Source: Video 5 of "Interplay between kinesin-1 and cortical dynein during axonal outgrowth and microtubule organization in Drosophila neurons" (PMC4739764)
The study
The authors image markers of microtubule plus-ends and minus-ends in cultured Drosophila neurons and S2 cells at different stages of process growth, and test what microtubule motors do in organizing the microtubules.

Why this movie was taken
It looks at minus-ends in a living neuron at an early stage of neurite formation. The neuron comes from a larval brain and had been cultured for 4 hr on a Concanavalin A-coated coverslip. The pan-neuronal driver elav-Gal4 expresses GFP-CAMSAP3 (green), a mouse protein that binds microtubule minus-ends. The plasma membrane is stained with CellMask Deep Red dye (red). No drug or knockdown is mentioned. Spinning disk confocal, single panel, after an opening text card. In the related figure, green arrows mark the CAMSAP3 position and magenta arrows the tip of the process; the movie has similar green and purple arrows. A clock in minutes is printed; the last frame reads 50 min. The methods give intervals of 1 or 5 min for CAMSAP3 movies. Scale bar 5 µm.

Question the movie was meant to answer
Where are the microtubule minus-ends in a young neurite, and how does their position relate to the position of the neurite tip over time?

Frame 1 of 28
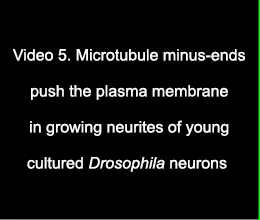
A neuron freshly dissociated from a larval brain is rebuilding its processes from a rounded cell body, and the question is what force extends them. Microtubules are polar: tubulin is added mostly at the plus-end, while the minus-end is slower and can be capped and stabilised. CAMSAP-family proteins, whose fly relative is Patronin, bind free minus-ends, so GFP-CAMSAP3 reports where those ends collect, and CellMask outlines the membrane they may press against.

In mature axons, plus-ends point mostly away from the cell body, so minus-ends at a growing tip would be unexpected. Earlier work from this field showed that kinesin-1 can slide one microtubule along another. Because kinesin-1 walks toward plus-ends, the sliding microtubule would move with its minus-end leading, which could carry minus-ends outward against the membrane. Cortical dynein is proposed to sort the polarity later. If sliding drives early outgrowth, CAMSAP3 should sit at the tip and advance with it; if plus-end polymerisation or actin alone did the work, minus-ends could stay behind.

This frame is only the title card, which states the authors' conclusion that minus-ends push the membrane. No cell is visible, so the neuron's starting state is still unknown, and even joint movement would show correlation rather than force.

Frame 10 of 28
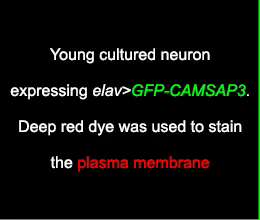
The neuron has still not appeared: this is a second text card, so nothing can yet be said about where its minus-ends sit or whether its process grows. The card only names the two reporters, and they set what the coming frames can show.

Because elav-Gal4 drives GFP-CAMSAP3 in neurons, the labelled cell should be a neuron rather than glia from the same brain. The protein is made on top of the fly's own Patronin, so a diffuse cytoplasmic pool is likely, and only local concentrations above it should be read as clustered minus-ends. The extra protein could also disturb what it reports, in either direction: purified CAMSAP3 decorates and stabilises growing minus-ends (PMC10940162), yet overexpressing Patronin in fly sensory neurons lowered a minus-end marker in their dendrites (PMC6438692). The membrane dye marks the cell's edge independently of microtubules, which lets the gap between CAMSAP3 and the process tip be followed as the tip moves.

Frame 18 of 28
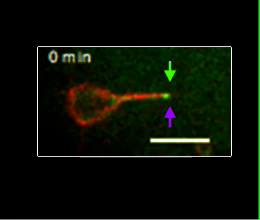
The young neuron already holds a cluster of microtubule minus-ends near the very end of its process, the reverse of the mature axon's arrangement. At 0 min it has one thin, unbranched process a little over 4 µm long, about as long as the cell body. GFP-CAMSAP3 is concentrated in a single spot, about 0.5 µm long, at the end of the thick part of the process, with a gap to that end near the resolution limit. A much fainter membrane thread runs another 0.6–0.8 µm beyond it without CAMSAP3, probably a filopodium, so some membrane already lies ahead of the minus-ends. The shaft has less than half of the tip signal and the neck of the cell body a weaker patch, so the tip spot is not simply diffuse protein filling the process.

At least some microtubules therefore probably lie with their minus-ends outward, as expected if kinesin-1 slid them out from the cell body. Plus-ends may be there too: in another 4 hr neuron from this study, growing plus-ends marked by EB1 run both ways along the process. One time point cannot exclude minus-ends made or trapped at the tip; the test is whether the cluster keeps pace as the process lengthens.

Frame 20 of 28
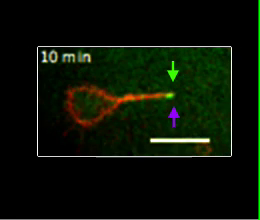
The neuron's process has barely lengthened, and its minus-end cluster has kept its place at the tip. The thick end holds nearly still to 5 min, then by 10 min lies about 0.3 µm farther from the cell body. GFP-CAMSAP3 shifts outward by a similar amount, and its gap to the membrane is below resolution. This weakly favours minus-ends that travel with the tip over ends left behind in the shaft, but the step is too small to settle it. The faint membrane thread ahead of the tip is gone by 5 min; it probably retracted or left focus, and the process grew no faster while it was there.

The slow pace is informative. In another young neuron from this study, photoconverted microtubules spread at roughly 2–4 µm per minute, and plus-end polymerisation in other cells can cover micrometres per minute, so neither motor speed nor tubulin addition probably sets this rate. Membrane tension, cortical actin or adhesion may be resisting a microtubule bundle already at the tip.

The CAMSAP3 patch at the neck remains at 5 min and is weaker by 10 min; it may have dispersed or left focus, and nothing shows it travelling down the shaft to the tip.

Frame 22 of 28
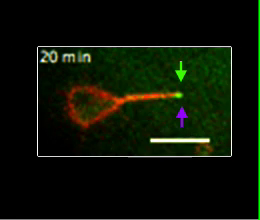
The neuron is now clearly extending its process, and its minus-end cluster travels with the tip. From 10 to 20 min the tip advances about 0.7 µm while the neck stays put, so the process itself lengthens, at roughly twice its earlier pace. GFP-CAMSAP3 covers nearly the same distance and leaves no comparably bright spot behind, which strengthens the case for minus-ends being carried outward, although continual capture at the tip could look similar.

The cluster does not move as a rigid dot. At 15 min CAMSAP3 is drawn out to about 0.8 µm: its front has advanced with the membrane and still touches it, while its rear has moved less. By 20 min the rear has caught up and the cluster is compact again, about 0.6 µm. The stretched signal may reflect several microtubules with staggered minus-ends, a leading few reaching the membrane first and the rest following, or CAMSAP3 coating a length of lattice near slowly growing minus-ends, as purified CAMSAP3 does (PMC10940162). The front stays within resolution of the membrane, so the timing cannot show whether minus-ends push it or follow it.

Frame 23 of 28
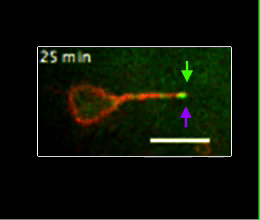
The neuron keeps extending its process at about the same pace, and its leading minus-ends stay close to the tip. The tip advances another 0.4 µm or so while the neck hardly moves, and the front and rear of the GFP-CAMSAP3 cluster each advance about 0.3 µm, so it keeps a length near 0.7 µm. The minus-ends moved as one group in this step, unlike the stretch and catch-up at 15 min.

A faint fringe of membrane now extends about 0.4 µm past the cluster, hardly more than the resolution limit, perhaps a short actin-based protrusion. The green arrow sits just ahead of the purple one, but the cluster's measured front is not beyond the membrane, so the arrows are no evidence of pushing.

Weaker CAMSAP3 also lies along the shaft and again at the neck. One shaft patch about 1.6 µm behind the cluster is where a similar patch lay at 20 min, so not every CAMSAP3 concentration advances with the tip. These patches may be other minus-ends or diffuse protein, and none can be followed toward the tip.

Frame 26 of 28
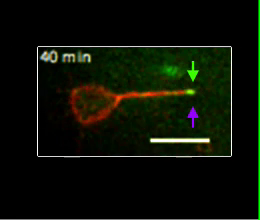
The neuron adds another 0.7 µm or so to its process by 40 min, and its minus-end cluster still leads. The neck stays in place, and both ends of the GFP-CAMSAP3 cluster advance by about 0.7 µm, so its length is unchanged. Minus-ends being carried as a unit fits best, though exchange of CAMSAP3 at the tip would look the same.

At 30 min a faint sliver of membrane extends about 0.5 µm beyond the cluster, and by 35 min minus-ends again reach the edge, because the cluster moves up and the sliver shortens. Actin may briefly protrude the tip before microtubules fill it. In an S2 cell from this study the membrane likewise stays ahead for some seconds while CAMSAP3 lags and then catches up, so at such moments minus-ends cannot be what holds the membrane out. The cell body also bears several thin membrane extensions without detectable CAMSAP3, one clearest at 35 min, perhaps filopodia or retraction fibres.

A weaker CAMSAP3 patch lies 1.4–1.7 µm behind the tip at 35 and 40 min, possibly trailing minus-ends. The shaft is straighter at 40 min, which might mean tension, but force cannot be read from shape alone. The CAMSAP3-channel patch beside the process at 40 min has no membrane link to it and is probably not part of this neurite.

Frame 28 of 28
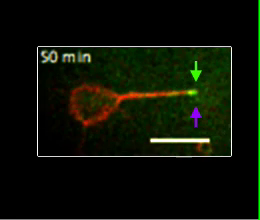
The neuron's outgrowth slows, yet its minus-end cluster remains at the leading end of the process. The tip hardly moves from 40 to 45 min, then gains about 0.2 µm by 50 min. GFP-CAMSAP3 nearly pauses and advances with it, keeping a length of 0.7–0.8 µm and leaving no resolvable gap to the membrane. Sharing a pause as well as a step fits mechanical coupling between minus-ends and the tip, but does not show which moves the other. If kinesin-1 sliding drives this growth, it is probably working against membrane or cortical resistance here.

The weaker CAMSAP3 patch in the shaft stays roughly where it was, so by 50 min it lies about 2 µm behind the tip; it may mark trailing minus-ends or coated lattice. The patch beside the process vanishes by 45 min with no visible effect on the neurite, supporting its exclusion from it.

Over 50 min the process gained about 2.2 µm, from a little over 4 to about 6.5 µm, with minus-ends at or close to its tip throughout. That matches the sliding model, but showing that they push would require blocking kinesin-1 or severing the microtubules.

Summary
The young neuron lengthens a single thin process while a cluster of microtubule minus-ends stays at its tip. At 0 min the process was a little over 4 µm long, with GFP-CAMSAP3 concentrated at the end of its thick part. Growth was slight until 10 min, quicker from 10 to 40 min, then paused until 45 min before a small last step. By 50 min the process was about 6.5 µm long, a gain of about 2.2 µm or 0.045 µm per minute, while the neck of the cell body stayed nearly in place. The CAMSAP3 cluster advanced and paused with the tip. It stretched to about 0.8 µm at 15 min, front at the membrane and rear behind, was compact again by 20 min, and otherwise stayed between 0.5 and 0.8 µm long.

In earlier work, kinesin-1 slides microtubules along one another to drive neurite outgrowth (PMC7021487), with minus-ends expected to lead, and in mature axons most plus-ends point outward. Minus-ends at this tip fit the sliding model. In another young neuron from this study photoconverted microtubules spread at micrometres per minute, far faster than this tip, which suggests that membrane, cortex or adhesion resists the microtubules, but neither motor nor force was observed here.

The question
The main minus-end cluster lies at the neurite tip and moves outward with it. It is already there at 0 min (frame 18), advances with the tip by 20 and 25 min (frames 22 and 23), and still leads at 50 min (frame 28). Any gap is usually below resolution; the exceptions are a faint membrane thread 0.6–0.8 µm ahead at 0 min, a slight fringe at 25 min and a sliver about 0.5 µm ahead at 30 min. Weaker CAMSAP3 along the shaft may mark other minus-ends.

The movie answers clearly where the main cluster is and how it follows the tip, for one neuron. It answers only partly whether minus-ends push the membrane, because pushing, following and continual capture at the tip could look alike.

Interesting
1. The growing tip shows no broad growth cone (frames 18 to 28), only faint membrane threads ahead of the minus-ends at 0 min and around 25–30 min (frames 18, 23 and 24). Microtubules may support the tip most of the time, with brief thin protrusions, probably of actin, that they then fill or that retract. Confidence is moderate to low, because thin filopodia may often be too dim and 5 min intervals miss fast ones; imaging an actin marker and depolymerising actin during growth would test this.

2. The cell body carries several thin membrane extensions without detectable CAMSAP3, seen at most time points, and none becomes a second neurite. Perhaps minus-end clusters help select which protrusion grows, or these are only filopodia or retraction fibres. Confidence is low; labelling microtubules and actin and following many such protrusions would help.

3. The tip cluster stretches at 15 min and then gathers again, and weaker CAMSAP3 lies about 2 µm behind the tip at 50 min. Microtubules may end at staggered positions and slide in turn, or CAMSAP3 may coat growing minus-end lattice. The stretch is a single time point and its cause is uncertain; faster imaging, photoconverting tubulin or bleaching the tip cluster would separate sliding from exchange, and endogenously tagged Patronin would check for overexpression effects.

